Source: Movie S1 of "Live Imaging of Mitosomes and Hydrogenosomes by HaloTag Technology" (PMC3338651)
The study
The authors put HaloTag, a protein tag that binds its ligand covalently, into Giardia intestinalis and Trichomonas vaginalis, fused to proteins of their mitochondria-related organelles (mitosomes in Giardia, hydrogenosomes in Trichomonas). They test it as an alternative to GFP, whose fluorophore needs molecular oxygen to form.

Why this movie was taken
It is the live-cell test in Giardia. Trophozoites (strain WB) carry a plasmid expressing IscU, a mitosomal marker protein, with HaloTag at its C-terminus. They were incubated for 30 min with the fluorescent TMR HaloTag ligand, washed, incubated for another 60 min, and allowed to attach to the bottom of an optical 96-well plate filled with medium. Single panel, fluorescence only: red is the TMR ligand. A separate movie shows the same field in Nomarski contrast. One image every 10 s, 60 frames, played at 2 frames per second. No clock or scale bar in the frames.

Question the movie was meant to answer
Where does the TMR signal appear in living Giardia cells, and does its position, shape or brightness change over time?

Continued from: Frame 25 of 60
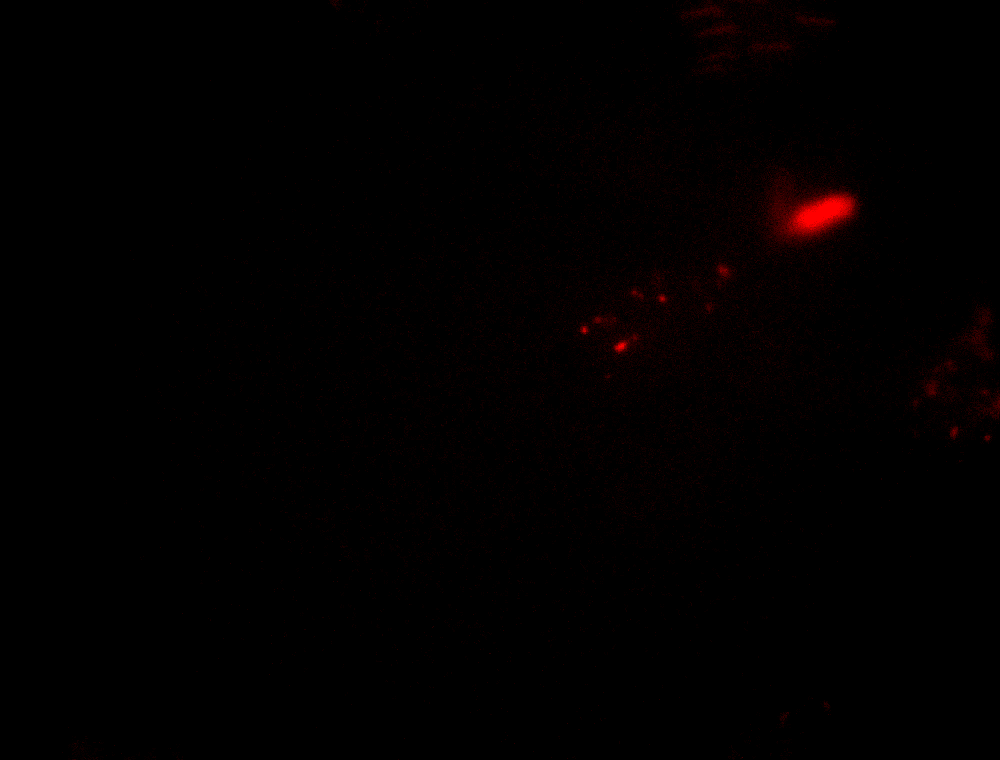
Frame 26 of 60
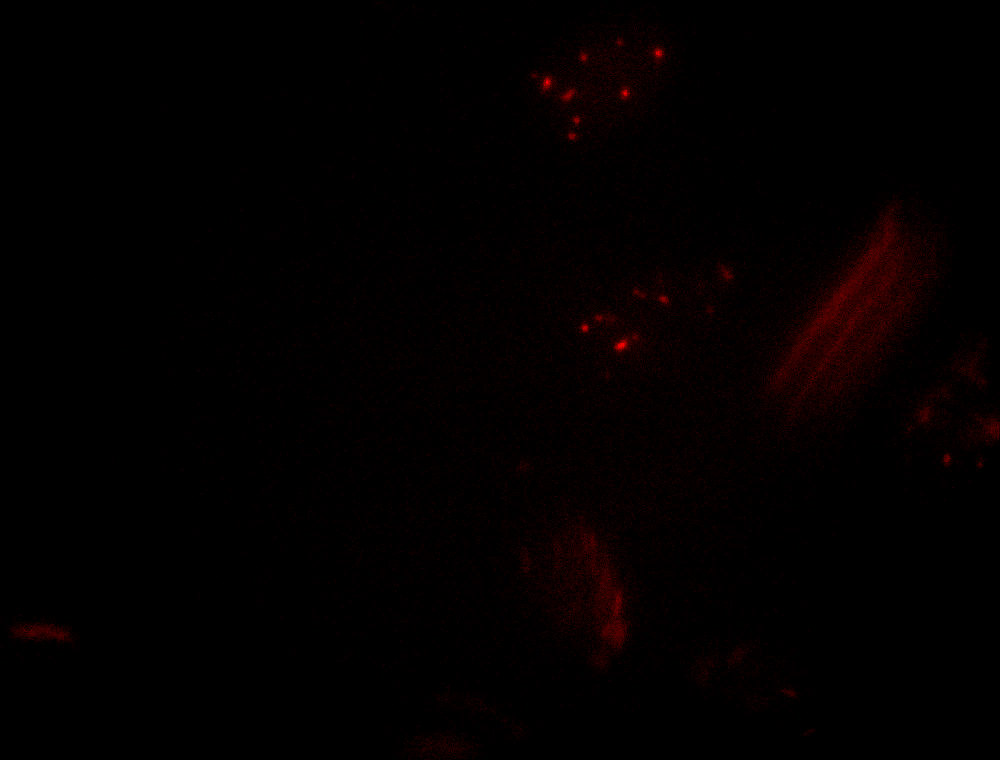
Attached and swimming trophozoites now sit side by side, and in both the mitosomes follow the cell body. The middle cell has settled after its large turn. Its labelled IscU foci shift only slightly, by a degree or two around the elongated focus, as expected if the ventral disc has regained its grip. The spotted cell at the far edge slides about a fifth of a cell length without turning. Its four clearest foci move by nearly the same amount, so it is the same cell as before, and the middle cell's stillness rules out stage drift.

A trophozoite with about nine sharp foci and faint haze has arrived at the upper edge, possibly the one streaking there 10 s earlier.

Another body beside the middle cell leaves straight, parallel streaks, so it was probably swimming forward without rotating during exposure. The saturated body has gone. The companion Nomarski movie shows a small, irregular refractile particle near its last position, with no cell outline, so it was probably a drifting fluorescent particle and the streaks a separate swimming trophozoite.

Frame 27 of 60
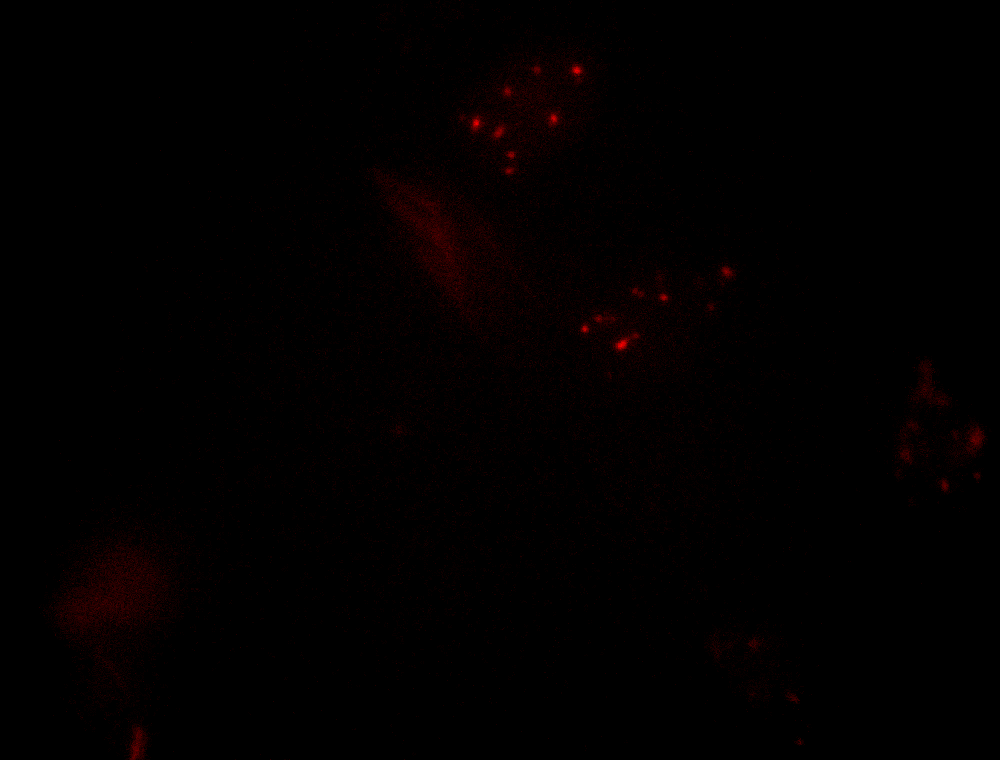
Three trophozoites turn while the middle one stays gripped, and all four carry their mitosomes as fixed sets. The cell at the upper edge slides about half a cell length and turns about 12°. Its nine labelled IscU foci keep their spacing and stay sharp, so it probably moved close to the surface, unattached or loosely attached, and was nearly still during exposure. The far-edge cell turns about 24° the same way, and a faintly labelled cell below it about 18° the opposite way. Flagellar beating explains such differing turns better than a shared flow.

In the middle cell the foci shift by hardly more than their own blur. Its outermost focus, smeared 10 s ago, is now compact, which suggests that end has stopped wobbling and fits the ventral disc regaining its grip.

The two large streaked bodies have left their places. A tapered, streaked one now lies between the upper and middle cells, probably another swimmer or one of them returning. It passes close without turning the middle cell, so proximity alone does not trigger a pivot.

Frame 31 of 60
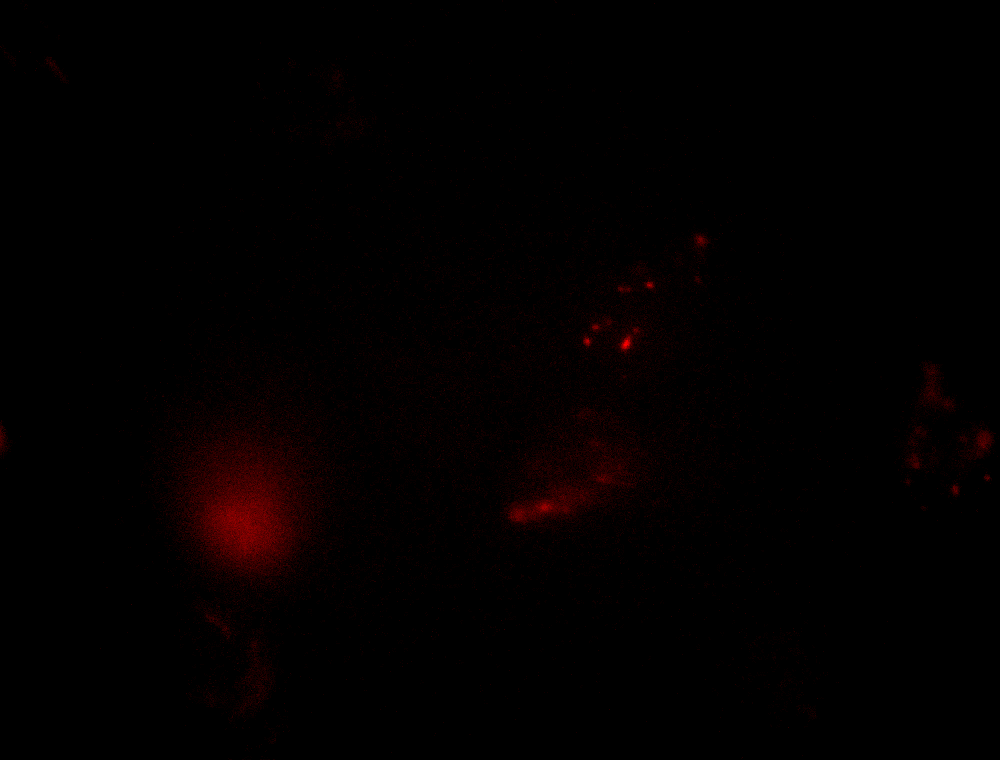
Trophozoites move quite differently here, yet mitosomes travel with the cell body in each one I can follow. The upper cell slides along an arc at about half to one cell length per 10 s, turning about 70° over 30 s before leaving view. Its labelled IscU foci keep their spacing to within about 5%, smearing slightly mid-journey, so the anchoring holds during sustained, probably flagellar, travel close to the surface.

The middle cell turns about 20° in the first 10 s, then stays within a few degrees, probably gripping again. The tapered swimmer leaves during that turn, and the companion Nomarski movie shows two trophozoites without detectable label close against the middle cell just before it, so contact may have contributed. A hazy trophozoite then stays close by for 20 s, and unlabelled ones later touch or lie beside the cell in Nomarski, without moving it, so contact alone does not predict a turn.

In that hazy cell, blurred spots merge into a band as it turns, again suggesting tilt and focus, not mitosome fusion. The broad glow is probably an out-of-focus body.

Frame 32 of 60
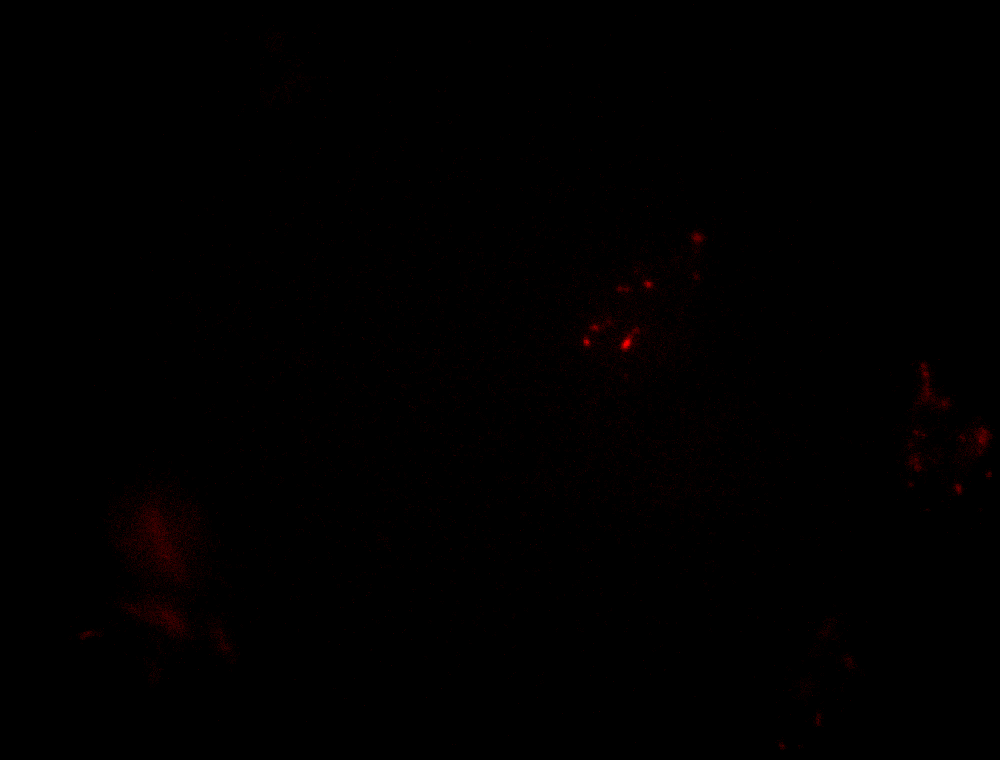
The middle trophozoite holds its grip while its hazy neighbour leaves within 10 s, probably by swimming. The middle cell pivots only about 2° around the elongated focus, and its labelled IscU foci keep their spacing and brightness. The companion Nomarski movie shows two trophozoites without detectable label beside it early in this interval, gone from there by its end. So neither close contact nor a close departure need dislodge an attached cell.

The far-edge cell turns about 5°, carrying its foci with it. Its blurred end sharpens into a short chain of spots, as expected if that end tilted toward the focal plane, so I read this as mitosomes resolving and not dividing.

Several faint foci appear in the lower part of the field, where only haze was visible, from a cell arriving or settling into focus. Opposite, the broad glow gives way to a dimmer body with an elongated core above other streaked shapes. It could be the same body nearer focus, but its lower brightness leaves replacement by another cell equally possible.

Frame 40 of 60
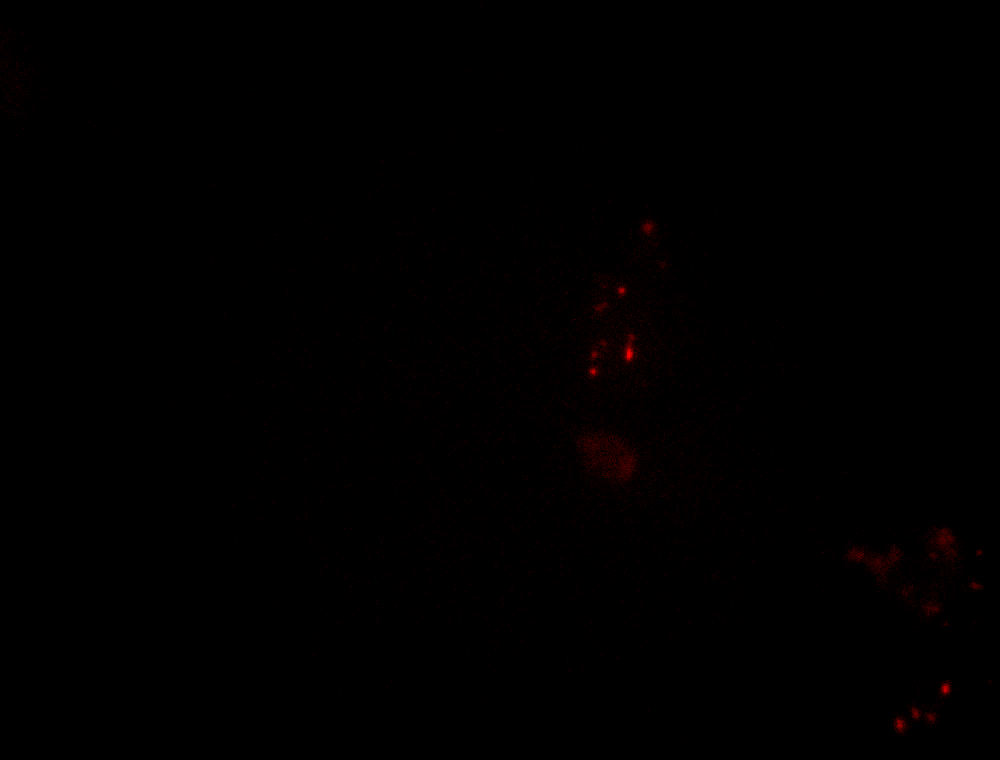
The middle trophozoite pivots again, this time caught in the act, and overshoots. It holds still for 40 s; then labelled IscU foci smear into arcs around the elongated focus, which stays compact. Within 20 s the cell has turned about 33°, then it swings back about 13° in the next 10 s and settles roughly 22° round. The arcs show directly that mitosomes sweep together around a point near that focus, probably where the ventral disc keeps some grip while flagella swing the body. Afterwards the foci regain their spacing, without clear dimming, splitting or merging.

The far-edge cell slips partly from view and returns, recognizable by its mitosome pattern, then turns nearly 50° in the same sense. Its foci fit one rotation, so the arrangement survives both travel and turning. Its chain blurs back into a band, again probably through focus.

A hazy body without resolved foci appears beside the middle cell only after that turn has begun, so its arrival there probably did not trigger it. The companion Nomarski movie shows an angular, refractile particle in exactly that place, so it is weakly fluorescent debris and not a trophozoite. A cell with a few bright foci has also entered below the far-edge cell.

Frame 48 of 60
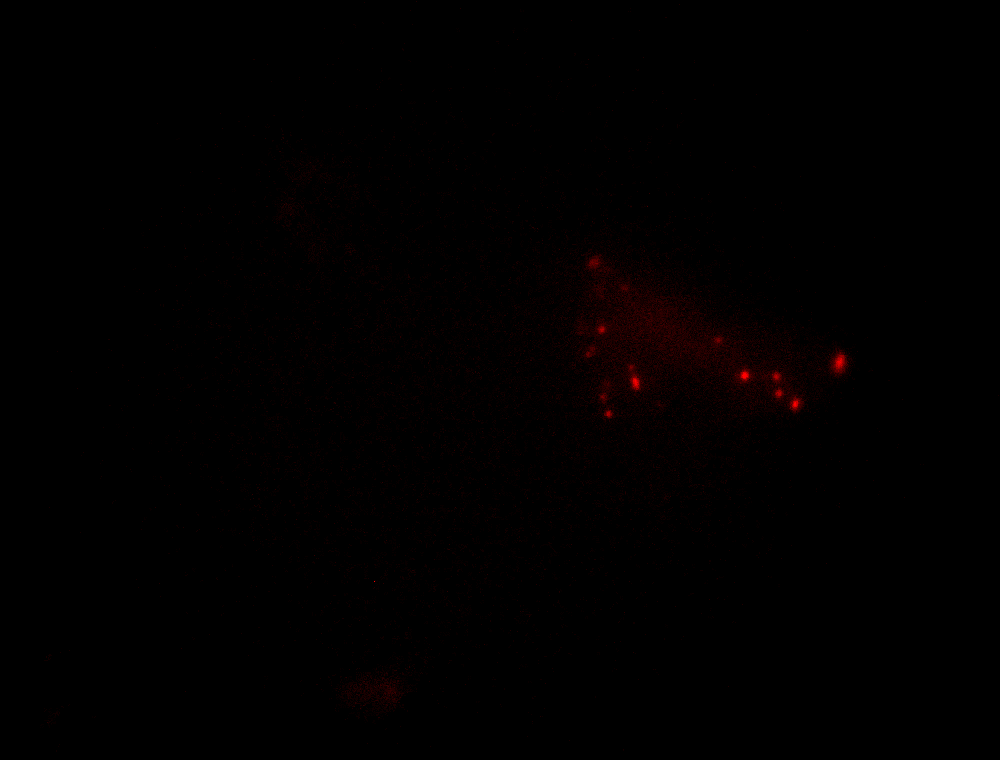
The middle trophozoite swings both ways around a loose pivot, and its mitosomes reverse with it. It turns about 43°, nearly all within 10 s, then 10 s later swings back about 45° within 10 s, its outer labelled IscU foci smeared into arcs. Two turns of about 12° follow, leaving it about 26° from its start, while the region near the elongated focus creeps about a sixth of a cell length, as if the grip slips. Distances between foci change by only a few percent, without clear dimming. Little label is visible close by when the first turn starts, but the companion Nomarski movie shows a nearly unlabelled trophozoite lying against the tail as the turn gets under way. The reversal coincides with a labelled neighbour's arrival, so contact or flagellar currents may have helped in both.

That neighbour smears into concentric arcs around one compact focus, so rotation about a point is not unique to the middle cell. It is gone 10 s later, and after another 10 s a trophozoite with about six bright, sharp foci lies on the other side, possibly the same cell. It then turns about 6-8°, pattern intact.

The far-edge cell has left, and the hazy particle is no longer beside the middle cell. The new glow between the two spotted cells is an out-of-focus swimmer, since their foci persist undimmed and Nomarski catches a tilted cell there.

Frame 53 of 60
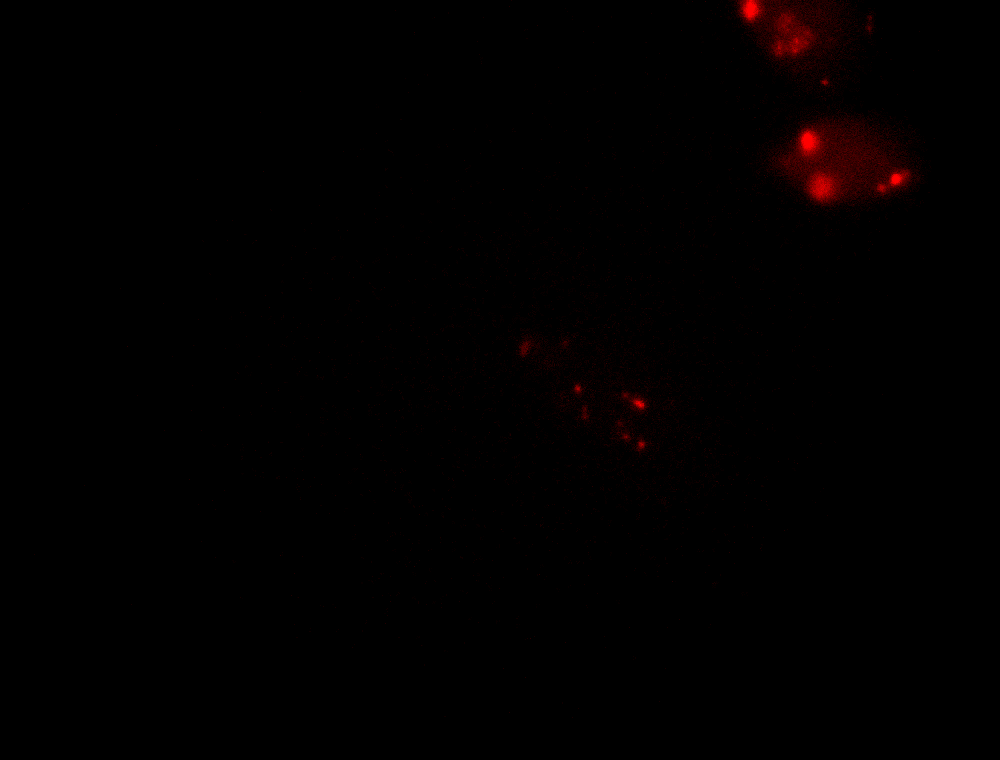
The middle trophozoite makes another quick swing and then grips again, while its neighbour repeatedly swims off and returns with its mitosome pattern intact. The middle cell is nearly still for 10 s, turns about 45° within the next 20 s, its outer IscU foci smearing mid-turn, then hardly moves. The foci keep their distances from the elongated focus, again without clear dimming. The turn coincides with the neighbour's return, but a later return leaves the cell still.

That neighbour disappears, reappears turned about 38°, disappears and returns turned roughly 20° further, matching focus for focus each time before leaving again. Streaked arcs during both absences suggest it was circling near the surface, so its mitosomes probably stay anchored even during swimming.

Two strongly labelled cells then arrive with unusually large, rounded bodies. In the lower one, haze fills a cell-shaped area beside sharp foci, favouring some cytosolic IscU or unbound dye; the large bodies may be aggregates, clustered mitosomes or dye-filled vacuoles.

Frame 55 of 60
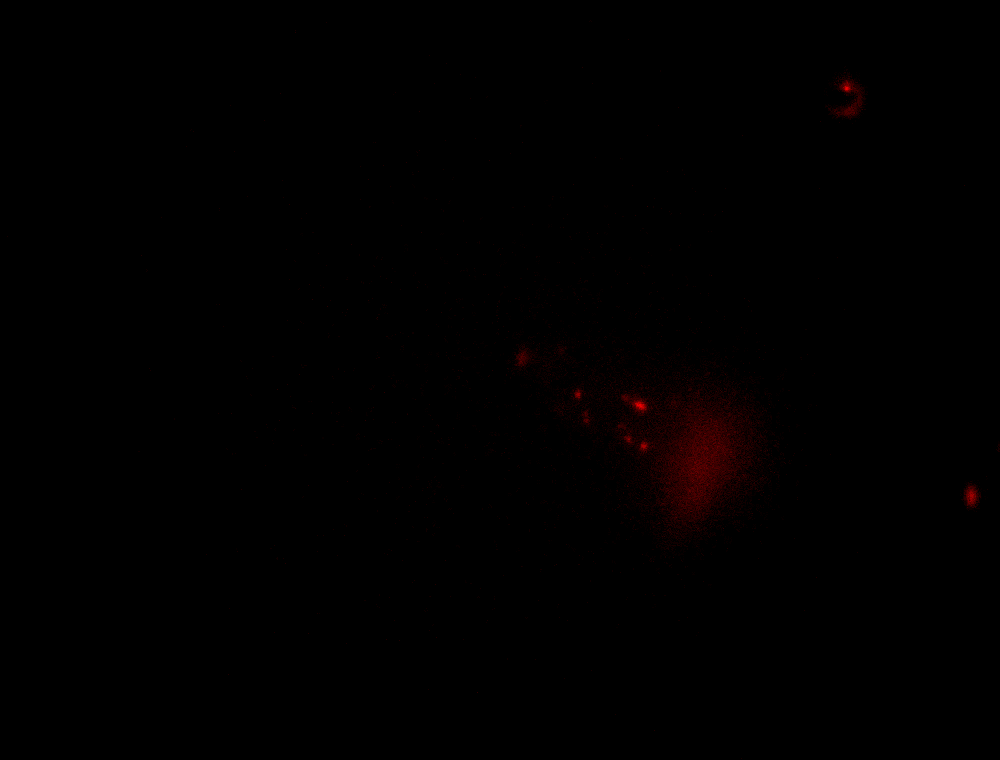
The middle trophozoite keeps its grip, while the two strongly labelled cells leave within 10 s, probably by swimming. A current could also have swept away loosely attached cells, but the middle cell's stability rules out stage drift. Their cell-filling haze leaves with them, as expected if that label was inside the cells. Of the two faint blurs that briefly follow, the larger lies on a round, refractile particle in the companion Nomarski movie and the smaller passes near another, so they are probably debris and not remnants of these cells. The nature of the large bodies stays open.

The middle cell creeps only about 4° around the elongated focus, mostly in the first 10 s, and its labelled IscU foci keep their spacing. They remain undimmed beside a broad new glow, probably a trophozoite out of focus, whose arrival triggers no turn. This again shows that a neighbour alone need not loosen the grip.

Near where the bright cells lay, a small C-shaped trace ends in a compact spot. It matches that refractile particle in size and falls along its drift path in Nomarski, so it is probably the fluorescent rim of the drifting particle and not a mitosome or vacuole.

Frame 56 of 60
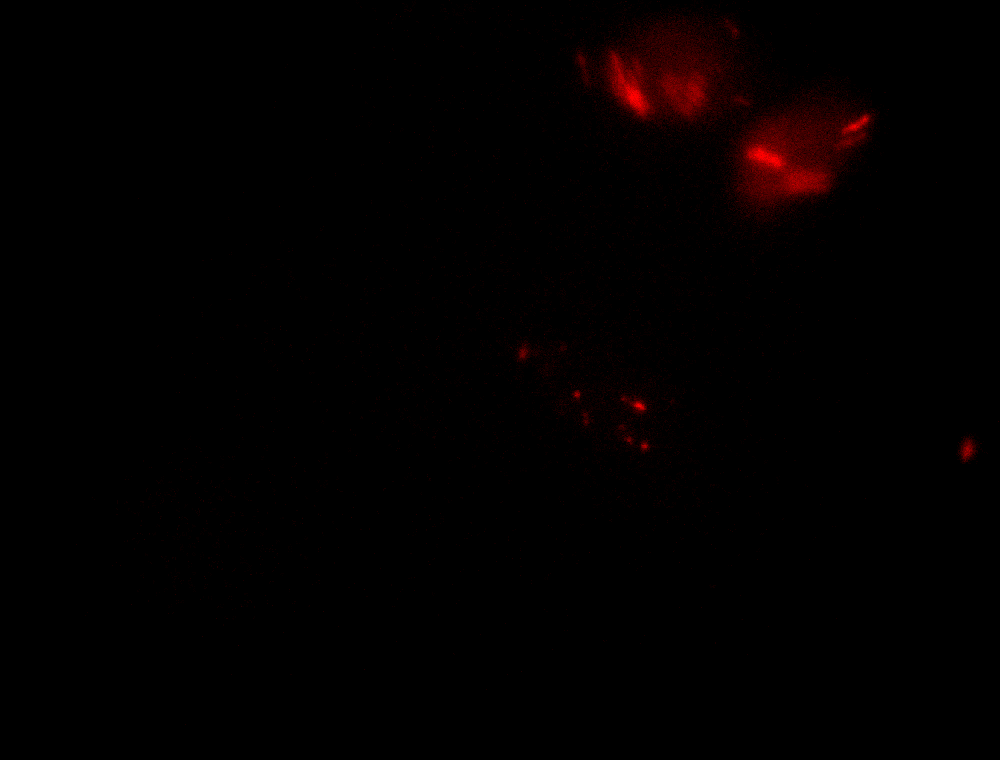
Two strongly labelled trophozoites arrive within 10 s and are caught moving, probably swimming along curves. In each, the labelled bodies smear into streaks whose direction changes across the cell, as expected if the whole cell turned during the exposure. Their matching haze and large bodies suggest they are the pair that left earlier, and the haze again fills each cell around the streaks. Leaving and returning together raises the possibility that they are linked, for example as daughters finishing division, but no connection is visible and two independent swimmers could look the same. The smearing prevents judging whether the large bodies are clustered mitosomes, aggregates or vacuoles.

The middle cell stays gripped, pivoting only about 2° around the elongated focus with its IscU foci undimmed. The broad glow beside it has gone without leaving residue, which fits a departing swimmer. The C-shaped trace is also gone, as expected of a drifting particle. A lone focus at the far edge shifts noticeably; Nomarski shows the tail of a cell mostly outside the field there, so it is probably a mitosome at that cell's posterior tip.

